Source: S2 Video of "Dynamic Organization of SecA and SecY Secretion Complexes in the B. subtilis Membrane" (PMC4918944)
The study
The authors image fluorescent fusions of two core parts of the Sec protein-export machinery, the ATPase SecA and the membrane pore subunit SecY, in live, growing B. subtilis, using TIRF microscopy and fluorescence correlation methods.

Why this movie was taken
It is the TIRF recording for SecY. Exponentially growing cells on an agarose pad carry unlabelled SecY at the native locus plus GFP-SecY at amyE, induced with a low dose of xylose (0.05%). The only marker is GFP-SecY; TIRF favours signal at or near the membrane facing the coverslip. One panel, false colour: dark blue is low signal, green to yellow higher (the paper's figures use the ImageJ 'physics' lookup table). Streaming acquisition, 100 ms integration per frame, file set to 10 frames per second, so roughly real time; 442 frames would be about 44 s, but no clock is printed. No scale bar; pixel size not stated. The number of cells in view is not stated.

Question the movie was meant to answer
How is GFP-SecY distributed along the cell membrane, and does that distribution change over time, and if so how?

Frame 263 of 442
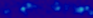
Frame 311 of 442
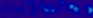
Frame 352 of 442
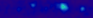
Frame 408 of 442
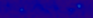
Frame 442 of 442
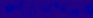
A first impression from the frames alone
A dense GFP-SecY cluster assembles late, when most of the labelled pool is already dark. Seen: weak patches become one broad cluster by frame 352. It is brighter and two-lobed at 353, stretches, and is weak by about 1.2 s after 352. It is far brighter than anything else in frames 352 and 353, and rivals peaks from the first third of the movie, when there was much more signal. Inference: random crowding should produce weaker peaks as the visible pool shrinks, so several unbleached translocons arriving together needs explaining. Candidates are a physically linked group (for example translocons held by one polysome), a patch arriving from membrane outside the TIRF field, newly inserted or newly matured GFP-SecY, or a rare chance meeting.

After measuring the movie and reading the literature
Late bright SecY patch: chance not settled
A patch of the fluorescent secretion protein SecY does flare up late in one movie, and nearly the same happened 7 seconds earlier; simulated independent molecules often reach its brightness but rarely match its size, share and duration together, so chance crowding is the simplest explanation but is not proved.

SecY is the membrane pore of the bacterial secretion machine. In this movie GFP-SecY bleaches from about 62,000 to about 14,000 grey-level units by frame 350. The question is whether a bright patch at frames 352-353 exceeds what a chance meeting of the remaining molecules would give. First, the limits: this is one cell, there is no second SecY movie, no drug or epifluorescence comparison can be made, and the strictest test went against pure chance.

The patch is real. Its peak climbs 73, 102, 114 and at frame 353 a 12-column window holds 38% of all signal, the largest share in the last 190 frames. Spots elsewhere keep their width and brightness, so it is not a focus or lamp change, unlike the true dropout at 241-243.

The description needs correcting. The site was occupied from about frame 341 by one to three moving spots; the group thinned out only by about 366; and frames 283-284 show a near twin, peaks 111 and 105, window sum 5,590 against 5,610, with only about 12% more total signal. By comparison with isolated spots the patch is worth four or five and the sudden gain about two (inferred, no single-GFP calibration).

Independent diffusers matched to the late signal reach this peak in 34 of 200 runs with equal unit brightness and in 71 of 200 and 82 of 150 with brightness spread. So brightness alone is ordinary. But peak, ratio and share together in the same two frames occurred in 4 of 550 independent runs, against 22 of 60 with a planted four-unit group. Two bright episodes, as seen, occurred in 30 of 550. The combined test was built after seeing the event and exaggerates rarity, and the model's cell shape and TIRF depth are assumed; its covariance brightness (2.5-2.8) is also below the real 3.5-4.0. These results keep a brief association, or a patch arriving from the cell side, open.

Long-lived large assemblies are disfavoured: simulated units of three or six lose half or more of their brightness as members bleach, while the real value stays at 3.5-4.0 to frame 370, though it drops to 2.85 afterwards. That is an average and says nothing about one short event.

SecA also shows a late excursion, but its labelling is much denser.

The source paper already says GFP-SecY foci assemble, change intensity within 700 ms and disperse. It does not mention this event in what could be read; S1 File and Figs S4 and S5 could not be opened.

Verdict: a real event of an already reported kind. Chance crowding is the simplest cause (about 55%), brief grouping is possible, and this movie cannot decide.

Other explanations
1. Brief physical grouping of several translocons (polysome or shared complex), about 25%. For: strict same-frame test 4 of 550 independent runs versus 22 of 60 with a planted group; two episodes in one window; patch above local average from about 346 to 361. Against: each single measure is ordinary; shape changes every frame; the post-hoc test; nothing in the movie labels ribosomes or complexes.
2. An organised patch rotating in from unilluminated membrane, about 12%. For: total rose by 3,515 at 351-352 (difference SD 1,582, third largest of 161) without an equal loss elsewhere. Against: the region itself rose only 1,559, and its largest one-frame rise is 1,981. Single-unit entry is already in the model.
3. New insertion, GFP maturation or recovery from a dark state, about 4%. For: total rises. Against: several units would have to switch on together beside existing ones within 0.1-0.2 s.
4. Focus, height or illumination change, about 3%. Real in this file at 241-243 (total down to about 3,400), but at 352-353 other spots keep width and brightness.
5. Display, splice or duplicate artefact, below 1%.

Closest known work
Nearest: PMC4918944 (opened, the source): same movie; reports foci that form, change intensity and disperse, read as translocases exchanging with free SecY. Left as new: only a late example with its twin, and a simulation test, which does not establish a new behaviour.
PMC4276291 (opened at passages): weakly induced single-helix GFP membrane protein in E. coli, TIRF, mobile foci of 30-70 molecules. Same: mobile membrane spots at low expression. Differs: organism, far larger groups, no late re-brightening.
PMC7029143 (opened at passages): RNase Y in B. subtilis, dynamic short-lived TIRF foci that grow after transcription arrest. Differs: protein, drug-tested.
PMC7809386 (opened at passages): SecA single molecules in E. coli, three interconverting mobilities, evenly distributed. Differs: SecA.
PMC10930709 (opened at passages): B. subtilis SecA tracking; abstract says SecA localization mimics ribosomes. No SecY burst in the passages read.
PMC8082313 (opened at keyword passages only): translocon review; nothing relevant returned.

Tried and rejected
Focus or lamp change: rejected by unchanged neighbour spots. Duplicates, splices, saturation: none at the event. Very bright or very dim units (A=60, A=20 equal) do not match the data. First simulation had too much flicker (lag-1 0.51 versus 0.59) and was repeated. My earlier claim that chance explains the event at about 80% was withdrawn: the larger runs of a check showed the strict test and the two-episode count going against it, and the simulated covariance brightness too low. Detection limit: a planted four-unit cluster passes the strict test in only 22 of 60 runs. Pixel size is not stated, so D stays in pixels; cell radius and TIRF depth in the model are assumed. S1 values are approximate (palette mismatch up to 7, every second frame).

